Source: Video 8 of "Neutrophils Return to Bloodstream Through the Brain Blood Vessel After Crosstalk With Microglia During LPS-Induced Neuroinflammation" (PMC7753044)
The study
The authors use two-photon intravital microscopy through a cranial window in anaesthetised mice to watch neutrophils and microglia in the living brain during inflammation induced by lipopolysaccharide (LPS; 1.0 mg/kg intraperitoneally, daily for 2 days, imaging 6 h after injection).

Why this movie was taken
It follows neutrophils at and near a brain blood vessel at higher magnification. The mouse is LysM-GFP/+, used to show neutrophils (green); Texas Red dextran (70 kDa), injected intravenously, fills blood vessels (red). The caption lists a white track for a neutrophil and a blue overlay for its displacement (printed as "replacement"). Two panels appear to show the same field side by side; probably one carries the overlays, but this is not stated. Stacks were taken in 1 µm steps over a depth of 40-50 µm, apparently about one per minute. The printed clock reads 00:00 in both the first and last frames, so the duration is unsure. Scale bar 20 µm.

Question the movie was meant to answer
How do neutrophils move relative to the blood vessel wall in the inflamed brain, and where does the tracked cell go?

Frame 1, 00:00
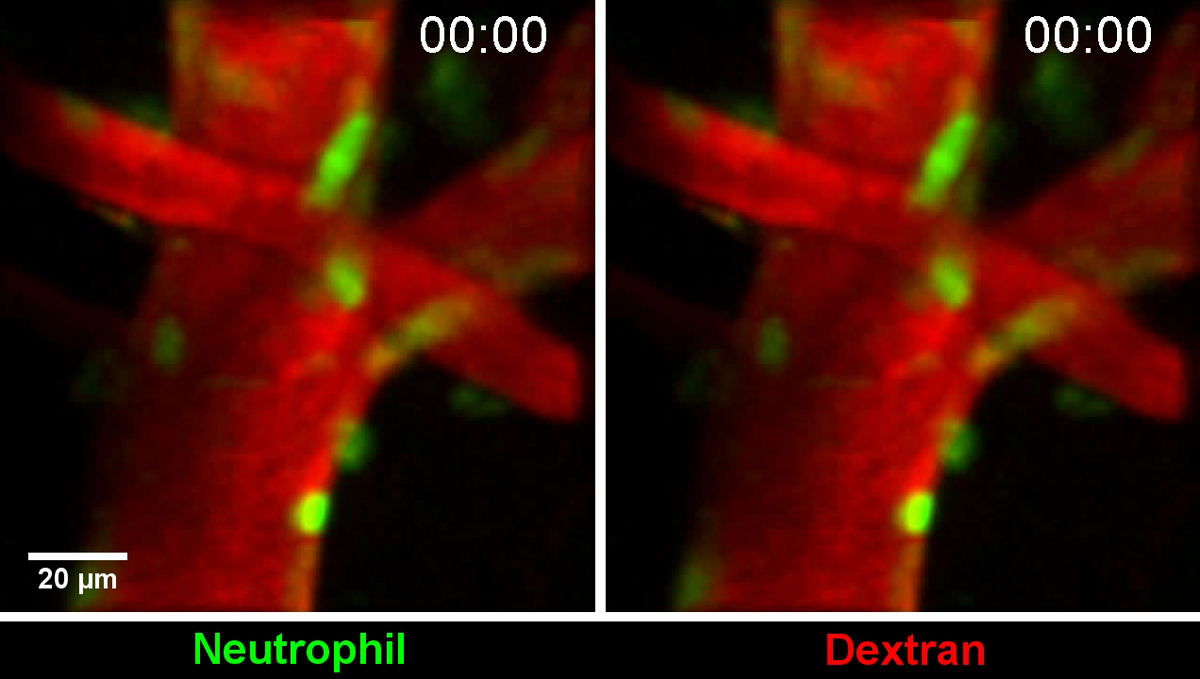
In this inflamed cortex, neutrophils are held at the wall of a large vessel, at the boundary between blood and brain. Normally the endothelium, sealed by tight junctions and backed by basement membrane, pericytes and astrocyte endfeet, lets few leukocytes stop. In other work, systemic LPS makes endothelium display selectins, ICAM-1 and chemokines, so neutrophils roll, arrest through β2 integrins, crawl and sometimes cross. The movie asks which of these steps a tracked cell takes and where it ends up.

Dextran fills a trunk roughly 45-50 µm wide, probably a venule, with narrower vessels crossing or joining it, and little has visibly leaked, so the barrier still holds back a 70 kDa tracer. Several bright LysM-GFP cells line one side of the trunk. One is stretched to about 20 µm, a shape that suits crawling or shear-drawn adhesion, while another is compact and overlaps the edge of the lumen, as an arrested or slowly crawling cell would. A dimmer cell beside it bulges beyond the dextran and may be crossing or already perivascular. If this is a depth projection, cells overlying the lumen could lie inside or on top of it. The faint cells farther out may be macrophages or monocytes, which LysM also marks.

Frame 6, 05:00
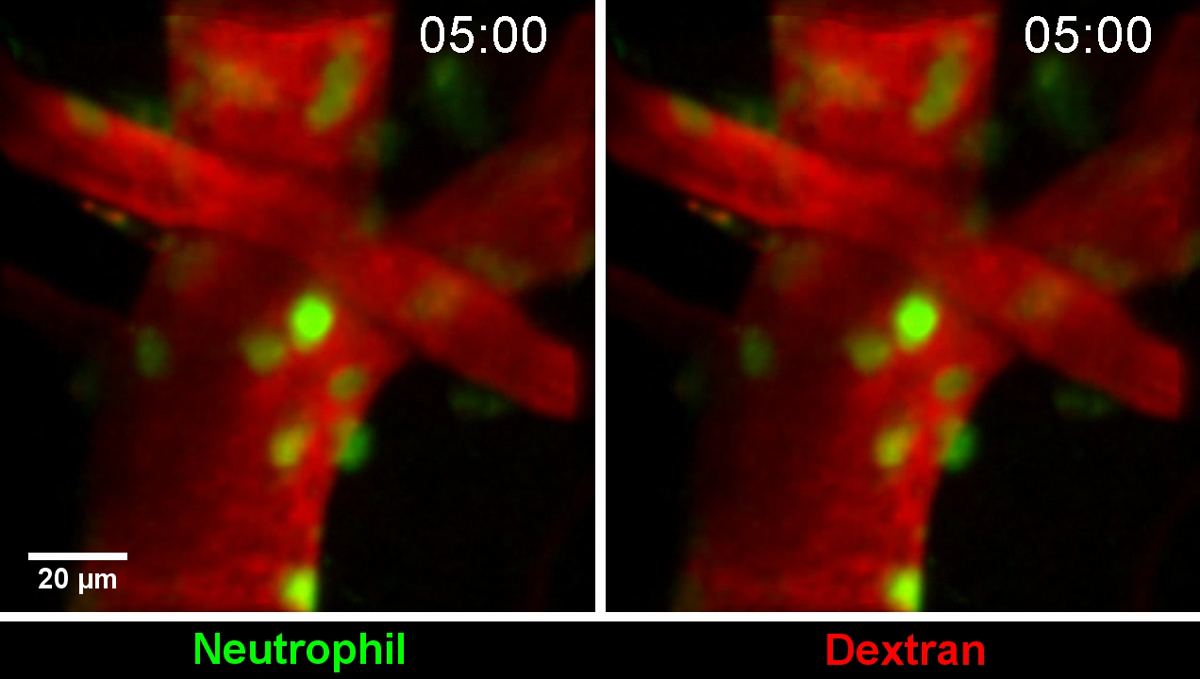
Neutrophils are now crawling along the inner face of the vessel wall, not sitting arrested or breaching it. The elongated cell travels about 35 µm along the trunk in five minutes, fastest between the first and second minute (about 16 µm), then slows to 4-5 µm/min and rounds up. The compact cell at the edge of the lumen creeps about 15 µm the same way. A third bright cell, ahead of the elongated one, advances about 17 µm by 04:00, then is no longer clear at its place by 05:00, so it may have let go or moved on quickly. Another neutrophil appears in the third minute, advances about 15 µm in the next, then slows beside the rounded cell.

This shared direction suggests blood flow biases their path. The speeds fit integrin-dependent crawling as known from other venules, where Mac-1 binds ICAM-1 (PMC3603207); rolling is usually much faster. Cells that come and go, some streaked, are probably less firmly held, though motion during each stack also stretches shapes.

The dimmer cell bulging beyond the dextran does not move, so it is more likely a perivascular resident than one in transit. No crossing is visible, and dextran stays confined.

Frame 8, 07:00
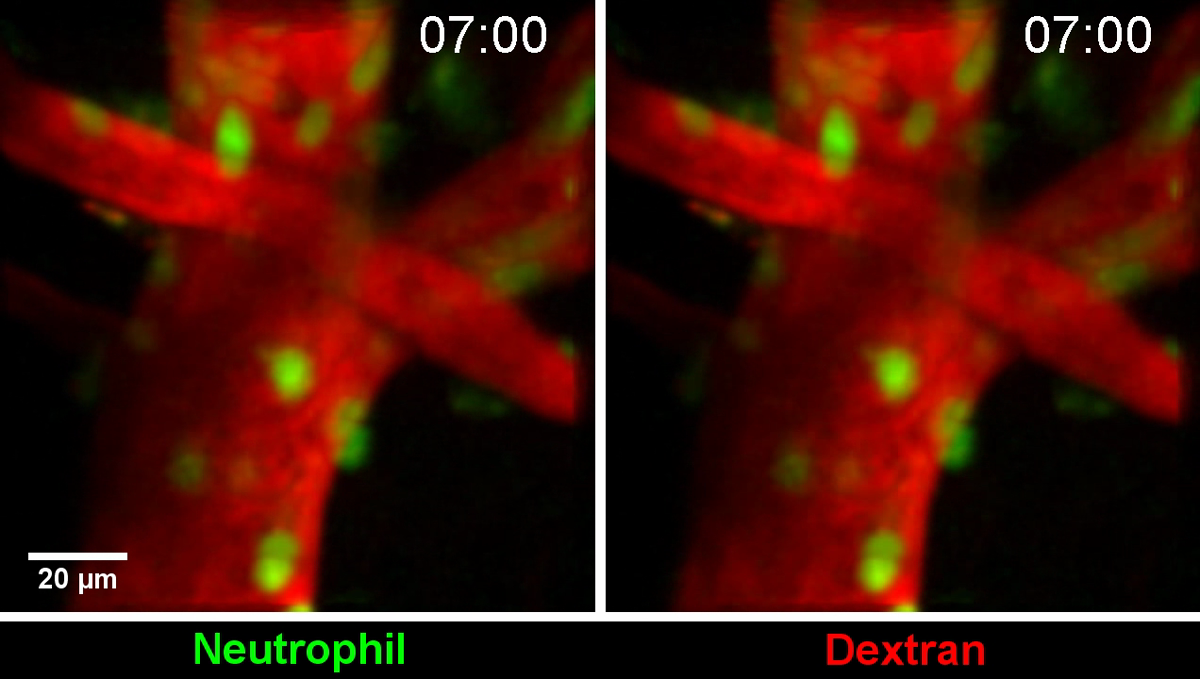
Neutrophils are still patrolling the inner wall, and their adhesions let them advance, change shape and let go at different rates. The rounded lead cell moves about 5 µm, then 6 µm, down the trunk, so its rounding was not an arrest. It carries a short process first on its forward side, then on its rear, as expected if actin protrusion alternates with rear retraction. Its former neighbour is gone, perhaps the dim cell now 25-30 µm farther along.

Farther back, a stretched cell barely moves in the first minute, then creeps the same way by 4-5 µm in the second, and a bright one about 15 µm long has settled on the wall. Another neutrophil stretches, then leaves its site; one of the two cells now touching downstream may be it, which would need about 20 µm/min, probably partial release into flow.

A crawling neutrophil draws up against the stationary perivascular cell, but their overlap does not show crossing, and dextran remains confined.

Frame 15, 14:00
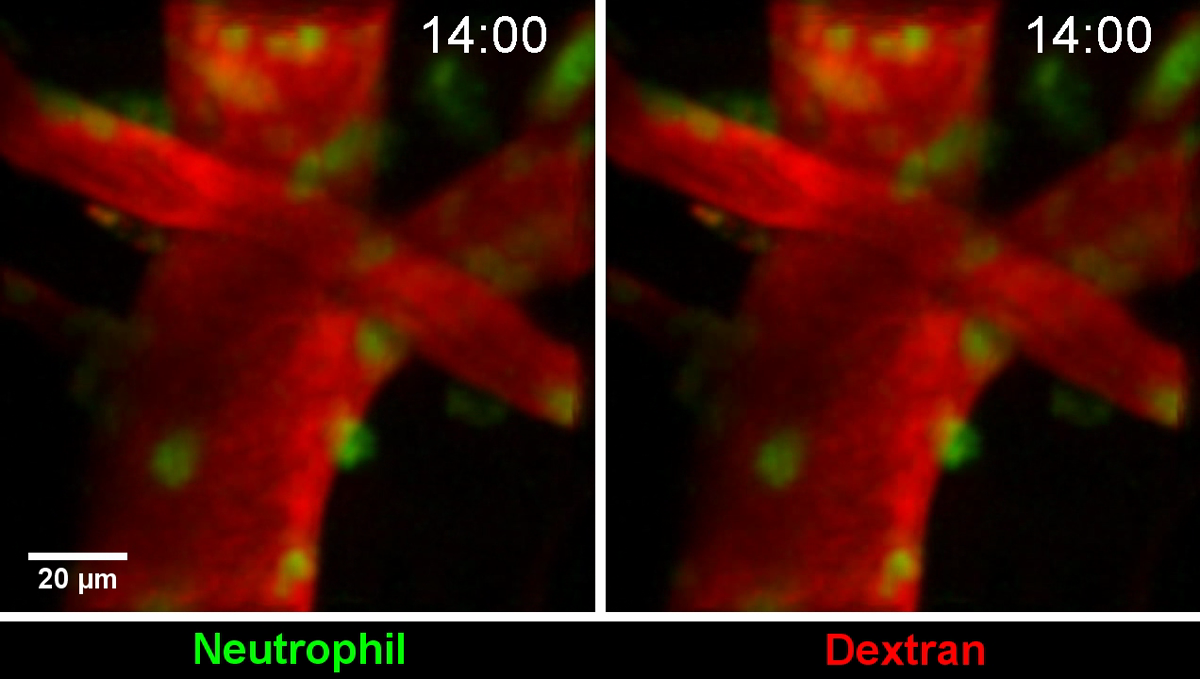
Neutrophils keep turning over on the inner wall, some holding fast while others crawl or let go. The touching downstream pair and the bright upstream cell are gone by 08:00; the pair was near the edge of view, so it may have crawled out, but the bright cell probably detached. The neutrophil drawn up against the stationary perivascular cell also leaves within that minute, with no new cell outside, so it probably stayed luminal.

The cell in mid-trunk flattens and stretches almost in place, rounds up, then advances about 9 µm by 10:00. It probably continues obliquely toward the far side, as integrin-anchored crawling allows, though a second bright arrival makes identities uncertain. A row of spots along the wall at 12:00 suggests a faster, loosely held cell sampled repeatedly during the stack.

Upstream, one neutrophil creeps under 1 µm/min from 08:00, and another lies against it from 13:00, perhaps at an adhesive patch. Dextran remains confined and no crossing is visible.

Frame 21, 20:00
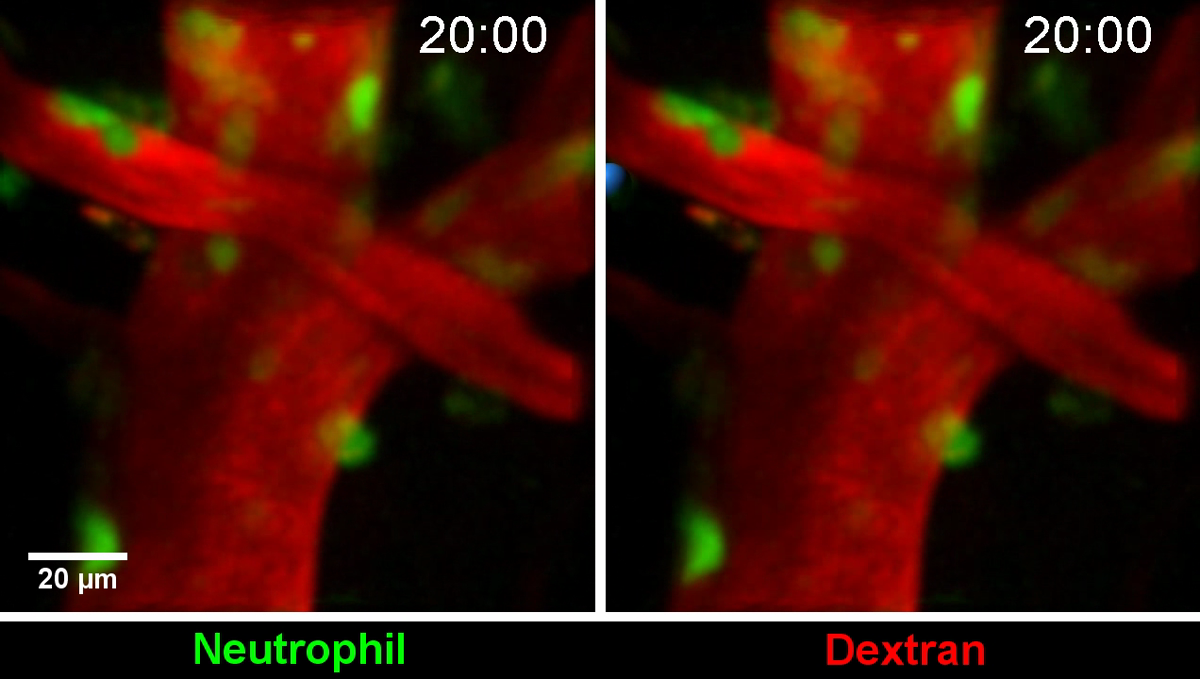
Neutrophils on the inner wall switch between holding and crawling. The mid-trunk cell stays nearly in place until 16:00, then crawls obliquely downstream at 7-9 µm/min. It slows to about 4 µm/min at the opposite edge, where it lies stretched along the wall. The oblique path suggests that the cell's own adhesion and traction contribute, not drag alone. At 20:00 it may bulge slightly beyond the dextran, but the dim lumen there cannot show whether it is crossing.

Farther upstream the abutting pair breaks up, while a bright newcomer creeps along the wall at roughly 3-6 µm/min. Neutrophils also collect on one side of the crossing vessel from 18:00, so adhesion is not confined to the trunk.

At 20:00 the analysis overlay first marks a cell entering at the edge of view, just outside that vessel's dextran. This is probably the tracked neutrophil, already extravascular; its exit was not seen, and an unfilled capillary remains possible. The perivascular cell stays put, and dextran remains confined.

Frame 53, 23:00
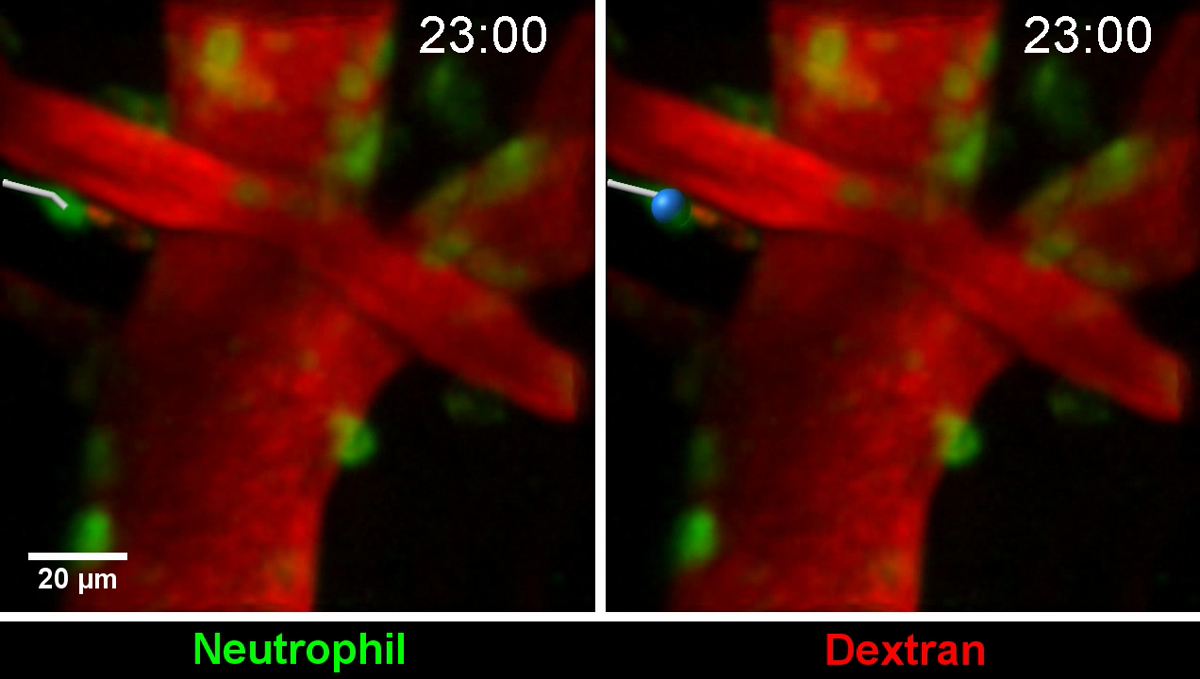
The marked neutrophil is moving through brain tissue along the outside of the crossing vessel, so motility continues without direct blood drag. It covers about 9 µm by 22:00 and another 4 µm by 23:00, roughly 4 µm/min; the held 22:00 clock is an editing pause, not an arrest. No dextran-filled lumen encloses its path, which favours an extravascular cell, though an unfilled capillary is still possible. Its track converges on the vessel, then bends to follow it, probably guided by basement membrane or local chemoattractants. It now abuts a stationary body positive in both channels, perhaps a perivascular macrophage holding dextran or autofluorescent material.

On the luminal side, turnover continues. Of two neutrophils on the crossing vessel, one is still visible at 22:00, about 10 µm farther along, and neither is clearly there by 23:00. A stretched trunk cell also comes and goes. The neutrophil at the trunk's far edge stays put, showing no completed exit. Dextran remains confined.

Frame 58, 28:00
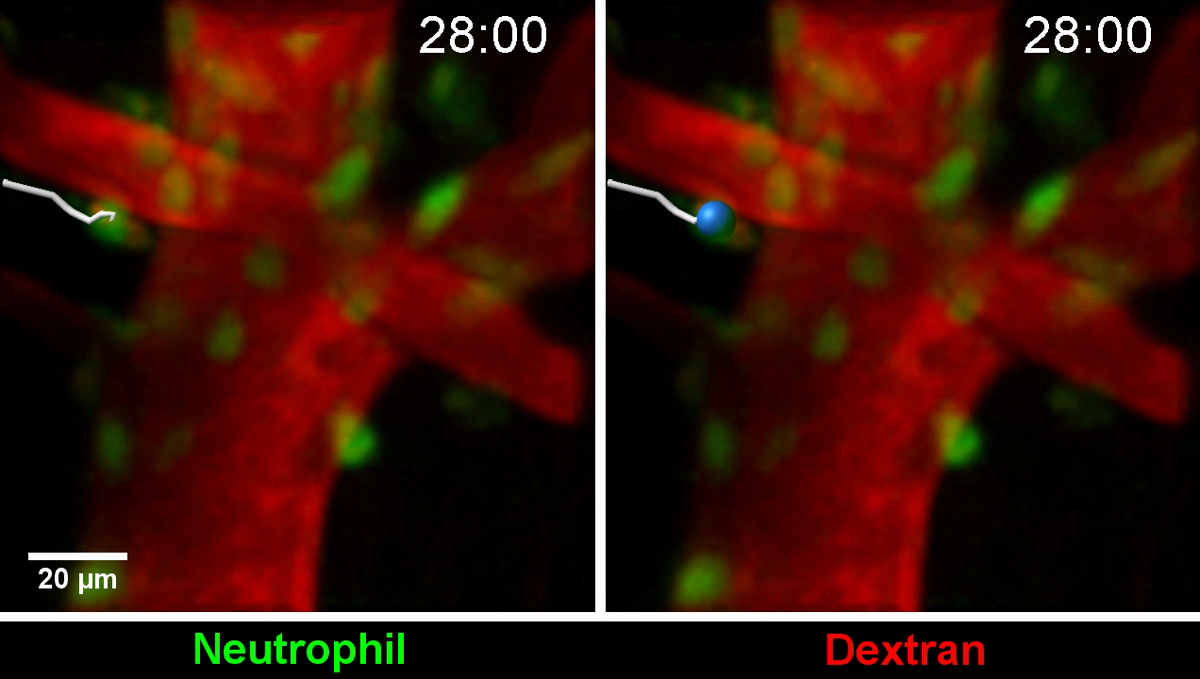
The marked neutrophil is slowing and probing a local site outside the vessel wall. It takes a roughly 12 µm path over five minutes, peaking near 4 µm/min by 25:00. It then turns toward the crossing vessel, moves onto the stationary two-channel body, and by 28:00 has nearly stalled and doubled back about 1 µm. This suggests confinement or inspection of that perivascular cell, probably through contact or short-range chemoattractants, rather than onward migration into tissue. Engulfment or a return to blood is not shown.

Inside the vessels, adhesion stays in turnover: at 26:00 a brief wave of neutrophils lies over the trunk and crossing vessel, without a clear lasting rise. One in the side branch crawls about 17 µm toward the trunk, at 3-4 µm/min overall. If flow biases its path, this branch drains into the trunk, supporting a venule. Streaks and beaded rows at 24:00-26:00 are probably faster, loosely tethered cells. The neutrophil that crossed the trunk holds its far edge until 27:00; by 28:00 a similar cell lies about 5 µm farther down that edge, so it has probably resumed crawling rather than exited. On the opposite edge, the perivascular cell stays fixed, half beyond the dextran. Dextran remains confined.

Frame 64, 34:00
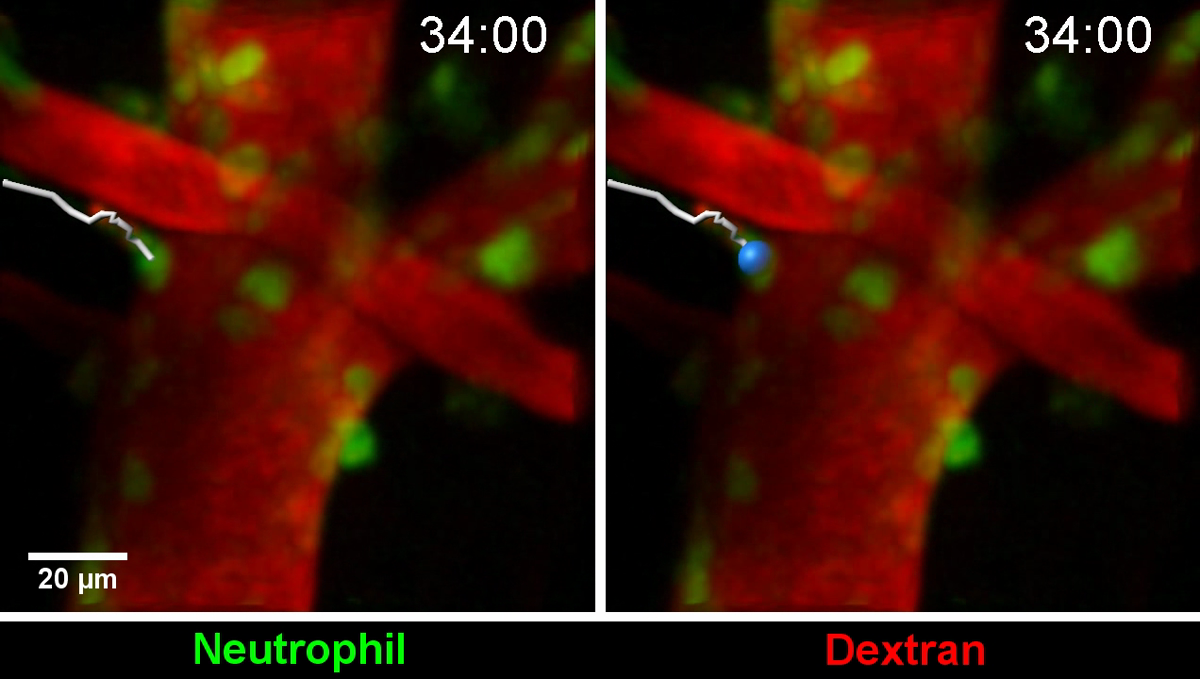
The marked neutrophil has broken out of its pause and is migrating again outside the vessels. It nearly stalls until 30:00, creeps at about 1-3 µm/min, then speeds up to 4-5 µm/min in the last minute. Its displacement is about 11 µm, into the angle between the crossing vessel and the trunk, where it lies against the trunk's outer edge. It has moved off the two-channel body, so that contact was probably a temporary inspection, not capture. The cell still keeps to the vessel surface, probably guided by basement membrane or perivascular chemoattractant.

Inside the vessels, the side-branch neutrophil now crawls about 17 µm mainly across the branch, so its path is weaker evidence for drainage into the trunk than its earlier approach suggested. A mid-trunk neutrophil creeps roughly 8 µm from 30:00, against the earlier prevailing direction, which points to active traction. Other cells bind only briefly: a very bright one appears at 31:00 and has gone a minute later, and another lies against the luminal side of the stationary perivascular cell at 31:00-32:00. The far-edge neutrophil is no longer at its site from 29:00, with no new cell seen outside, so it probably stayed luminal. The perivascular cell does not move, and dextran stays confined.

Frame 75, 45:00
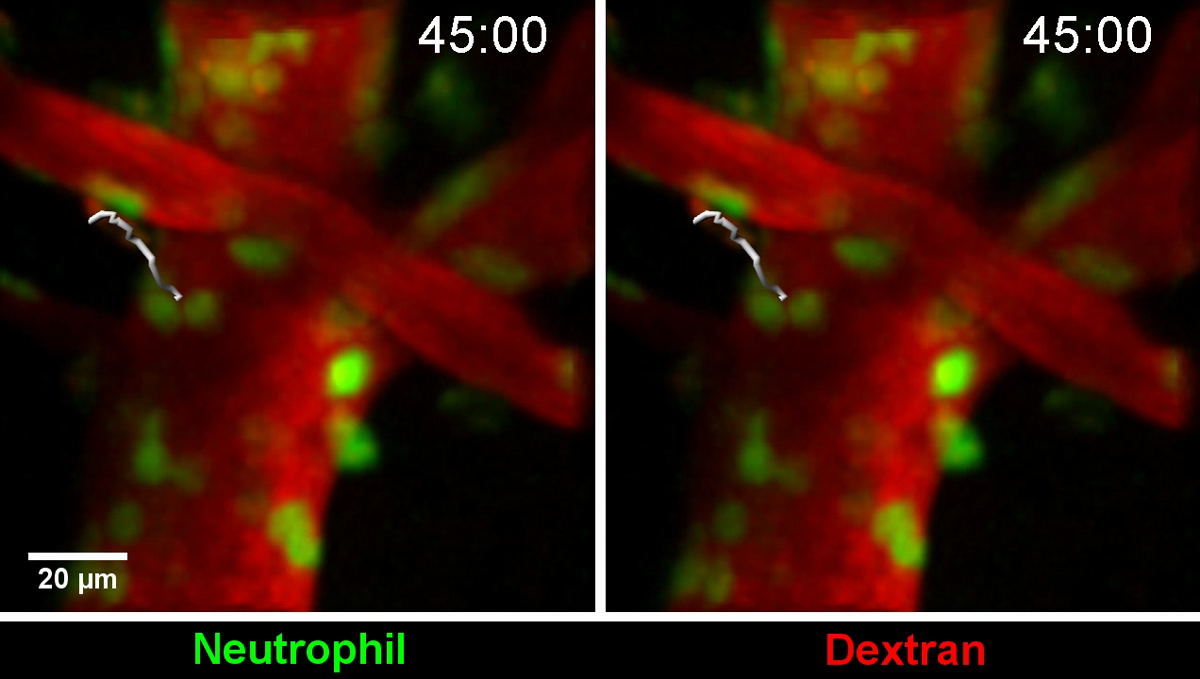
The marked neutrophil passes from the perivascular space onto the trunk and disappears from view, consistent with reverse transendothelial migration back into blood, which is documented in inflamed muscle venules (PMC4504024). It covers about 10 µm from 34:00 to 38:00, at 1-4 µm/min, then nearly stalls by 39:00 about 7 µm inside the dextran edge. Its GFP signal fades steadily on the way, and its marker is gone by 40:00, where the track ends. Re-entry would explain the dimming and the loss, but the cell could instead have crawled over or under the vessel. No gap or squeezing is resolved, and another cell lies against it at 36:00, so both the crossing and the final identity are inferred.

A second neutrophil apparently follows the same perivascular route. It enters beneath the crossing vessel at 36:00, reaches the two-channel body at 38:00 and lies stretched along the trunk's edge at 39:00-40:00, about 35 µm in three minutes if it is one cell. Faint cells keep appearing near the track's end, including a rounded pair at 45:00; none can be assigned to the marked cell.

Luminal adhesion stays dynamic: a very bright trunk cell at 38:00 is gone at 39:00, while another creeps about 7 µm from 43:00 toward the stationary perivascular cell. That cell does not move, and dextran stays confined, so any passage occurs without visible bulk leakage.

